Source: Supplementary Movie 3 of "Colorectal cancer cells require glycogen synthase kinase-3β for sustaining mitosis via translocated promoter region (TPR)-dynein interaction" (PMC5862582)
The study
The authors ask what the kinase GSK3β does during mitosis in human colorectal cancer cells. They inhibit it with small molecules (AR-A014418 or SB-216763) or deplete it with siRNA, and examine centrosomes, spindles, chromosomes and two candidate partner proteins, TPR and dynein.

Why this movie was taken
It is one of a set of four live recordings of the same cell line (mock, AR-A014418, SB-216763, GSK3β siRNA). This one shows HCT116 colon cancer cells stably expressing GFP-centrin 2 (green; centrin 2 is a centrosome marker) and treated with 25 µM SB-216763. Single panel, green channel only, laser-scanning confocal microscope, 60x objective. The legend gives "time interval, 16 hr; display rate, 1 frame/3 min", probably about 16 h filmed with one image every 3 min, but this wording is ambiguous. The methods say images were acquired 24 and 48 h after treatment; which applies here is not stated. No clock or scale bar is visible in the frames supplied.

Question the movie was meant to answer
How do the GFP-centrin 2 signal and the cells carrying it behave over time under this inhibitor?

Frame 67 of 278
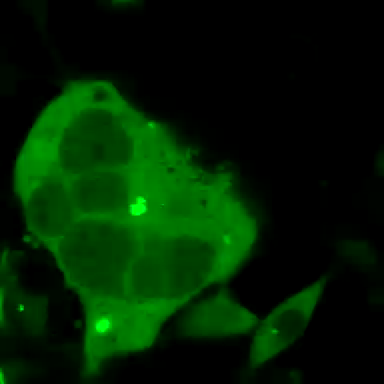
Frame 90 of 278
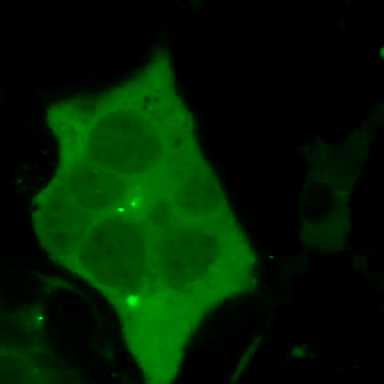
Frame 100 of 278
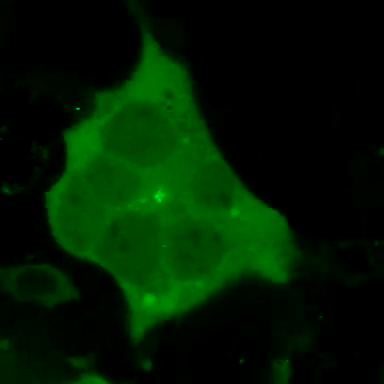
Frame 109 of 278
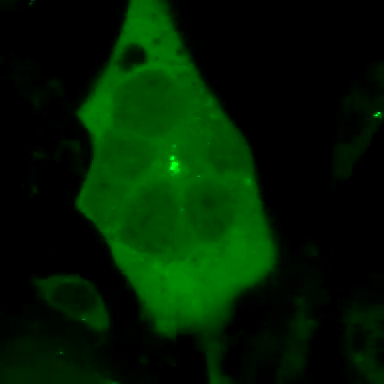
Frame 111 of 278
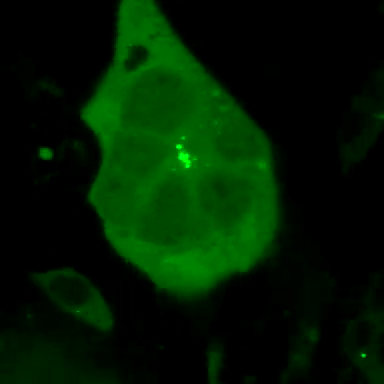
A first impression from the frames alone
Nuclei appear to lose their GFP-centrin exclusion gradually and unequally, hours before the collapse. Seen: at frames 67-79 all nuclei are clearly darker than the cytoplasm. By frames 144-165 the contrast is weaker and dark nucleoli stand out. At frames 187-201 the upper nuclei are almost level with the cytoplasm, while the two lower nuclei keep outlines. These lower nuclei are still outlined at frame 208. Known: soluble proteins near 45-50 kDa, such as GFP-centrin 2, cross nuclear pores slowly, and centrin 2 has been reported at nuclear pores. The study also considers TPR, a nuclear pore basket protein. Inference: ageing or drug-altered pores, or weak envelopes formed after faulty mitosis, may leak progressively and separately in each nucleus. The collapse would then end a long decline in nuclear compartmentalisation. The notes discuss outline loss only at the collapse. Focus drift, flattening of nuclei and bleaching are serious alternatives.

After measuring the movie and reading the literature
Giant cell's nuclei lose contrast before cell death
In one drug-treated giant cancer cell with many nuclei, a green protein at first partly kept out of the nuclei became more evenly shared with the cytoplasm hours before the cell died, in all five nuclei that could be followed, but a single optical slice cannot prove that the nuclei leaked.

No z-stack, inert nuclear reporter or untreated giant cell is available, so leakage cannot be demonstrated from this movie. What can be measured is one giant cell with about six nuclei in shared cytoplasm.

When recording starts at frame 67, after a title card, diffuse GFP-centrin 2 is about half as bright in nuclei as in cytoplasm. In 5 of 5 nuclei followed from the start, the ratio rises from .49-.54 to .67-.81 by frame 122 and .75-.83 by 180. A fit without hand-placed regions agrees. The loss of contrast is real in the pixels.

The first reader's account needs correcting. Most change comes in the first 35-55 frames, followed by a near plateau in three nuclei and slow creep in two. Early on it is chiefly the cytoplasm dimming; nuclei brighten slightly. From 155 to 198 the lower nuclei brighten, with cytoplasm also up a little. The striking late loss in the upper nuclei accompanies a shrinking nuclear profile and a nearby vacuole that blurs, vanishes and returns; nuclei moving or leaving focus is the better reading.

Is the shared trend redistribution? It survives whole-section normalisation. At matched outline area, frame 73 versus 180, all five nuclei are higher later. A nearly black vacuole limits haze where it lies, and one nucleus keeps a sharp edge. Mononucleate neighbours give .29-.47 in 12 of 15 automatic measurements, early and late; three failed visibly.

Against it: another nucleus's edge blurs; the nucleolus test splits two nuclei against two; and in Movie 2 the ratio climbs from .27 to .40 as that cell shrinks by 44%. I had first read Movie 2 as flat, which was wrong. It may be a weak repeat or show that rounding alone raises the ratio. I give net entry about 0.5 and geometry 0.35.

Movie 4 has one giant nucleus with little exclusion throughout; Movie 1 enters mitosis too soon to serve as control. So the multinucleate time course repeats in 0 of 3 GFP-centrin movies.

The passages, Figures 1-5 and supplement legends do not report it. They show less TPR and cleaved PARP-1 after inhibitor, and weak TPR rims in a multinucleate field, but no permeability. Early nuclear leakiness in dying cells is known, XPC can draw centrin-2 into nuclei, and slow filling of young nuclei would look alike (inference). What is left as new is one possible example in one multinucleate cell; its cause and any link to the collapse are untested.

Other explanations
1. Geometry/haze: the cell thickens and nuclei overlap or tilt, so more cytoplasm lies above and below. For: Movie 2 rises with shrinkage (rho with area -.71); N1 blurs; flat nucleolus gap in N1 and N4; focal changes visible. Against: matched-area comparison, weak ratio-area relation in the giant cell (rho -.39 to .01), dark vacuole, sharp N4 edge. About 0.35 as main cause of the shared trend; about 0.8 as cause of the late upper-nucleus loss.
2. Regulated accumulation through XPC binding, for example after damage or light exposure. No test here. About 0.07.
3. Slow filling of recently reformed nuclei through normal pores: fits rise and plateau; not separable from leaky pores, so counted inside the best explanation. Low neighbour ratios count mildly against it.
4. Bleaching or display scaling alone: low neighbour ratios and zero background count against it. About 0.05.
5. Loss of a cytoplasm-only pool: fits the early dimming, in which nuclei change little; does not explain 155-198. About 0.03.

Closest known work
Nearest, PMC7184752 (opened, passages): review; nuclear envelopes become leaky early in apoptosis, also before caspase activation, with entry of a 104 kDa reporter; caspases cleave nucleoporins including Tpr. Same: loss of compartmentalisation before nuclear destruction. Left as new: only its possible occurrence, with an early phase and plateau, across the nuclei of one GSK3-inhibitor-treated multinucleate cell.
PMC3737541 (opened, passages): nuclear centrin-2 depends largely on XPC. Same protein, no dying giant cell.
PMC8035210 (opened, passages): p21-GFP accumulates at different rates among nuclei of one cell; a regulated nuclear protein.
PMC3139644 (opened, passages): Tpr depletion retains NES-GFP in nuclei; an export defect.
PMC7614780 (not opened; listing): force on nuclei raises passive pore permeability.

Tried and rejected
Unequal per-nucleus leakage: not separable from focus and geometry. Nucleolus gap as haze test: 2 of 4 nuclei each way. Movie 2 as a flat control: withdrawn after automatic measurement showed .27 to .40; the earlier hand ROIs were scattered (.31-.84). Hand neighbour ROIs at 73, 79, 101 and 184 were off target; the automatic pass replaced 79, 101 and 184. Movie 4 fixed cytoplasm ROI gave ratios above 1 because that region is thin or dim; radial profiles are nearly flat. Edge width of N5 too noisy. N1-N3 positions after about frame 188 uncertain. One run in a check stopped with an error after Movie 2 frame 152; rerun in a check. Movie 7: GFP-TPR signal fades with changing focal level; not quantified.

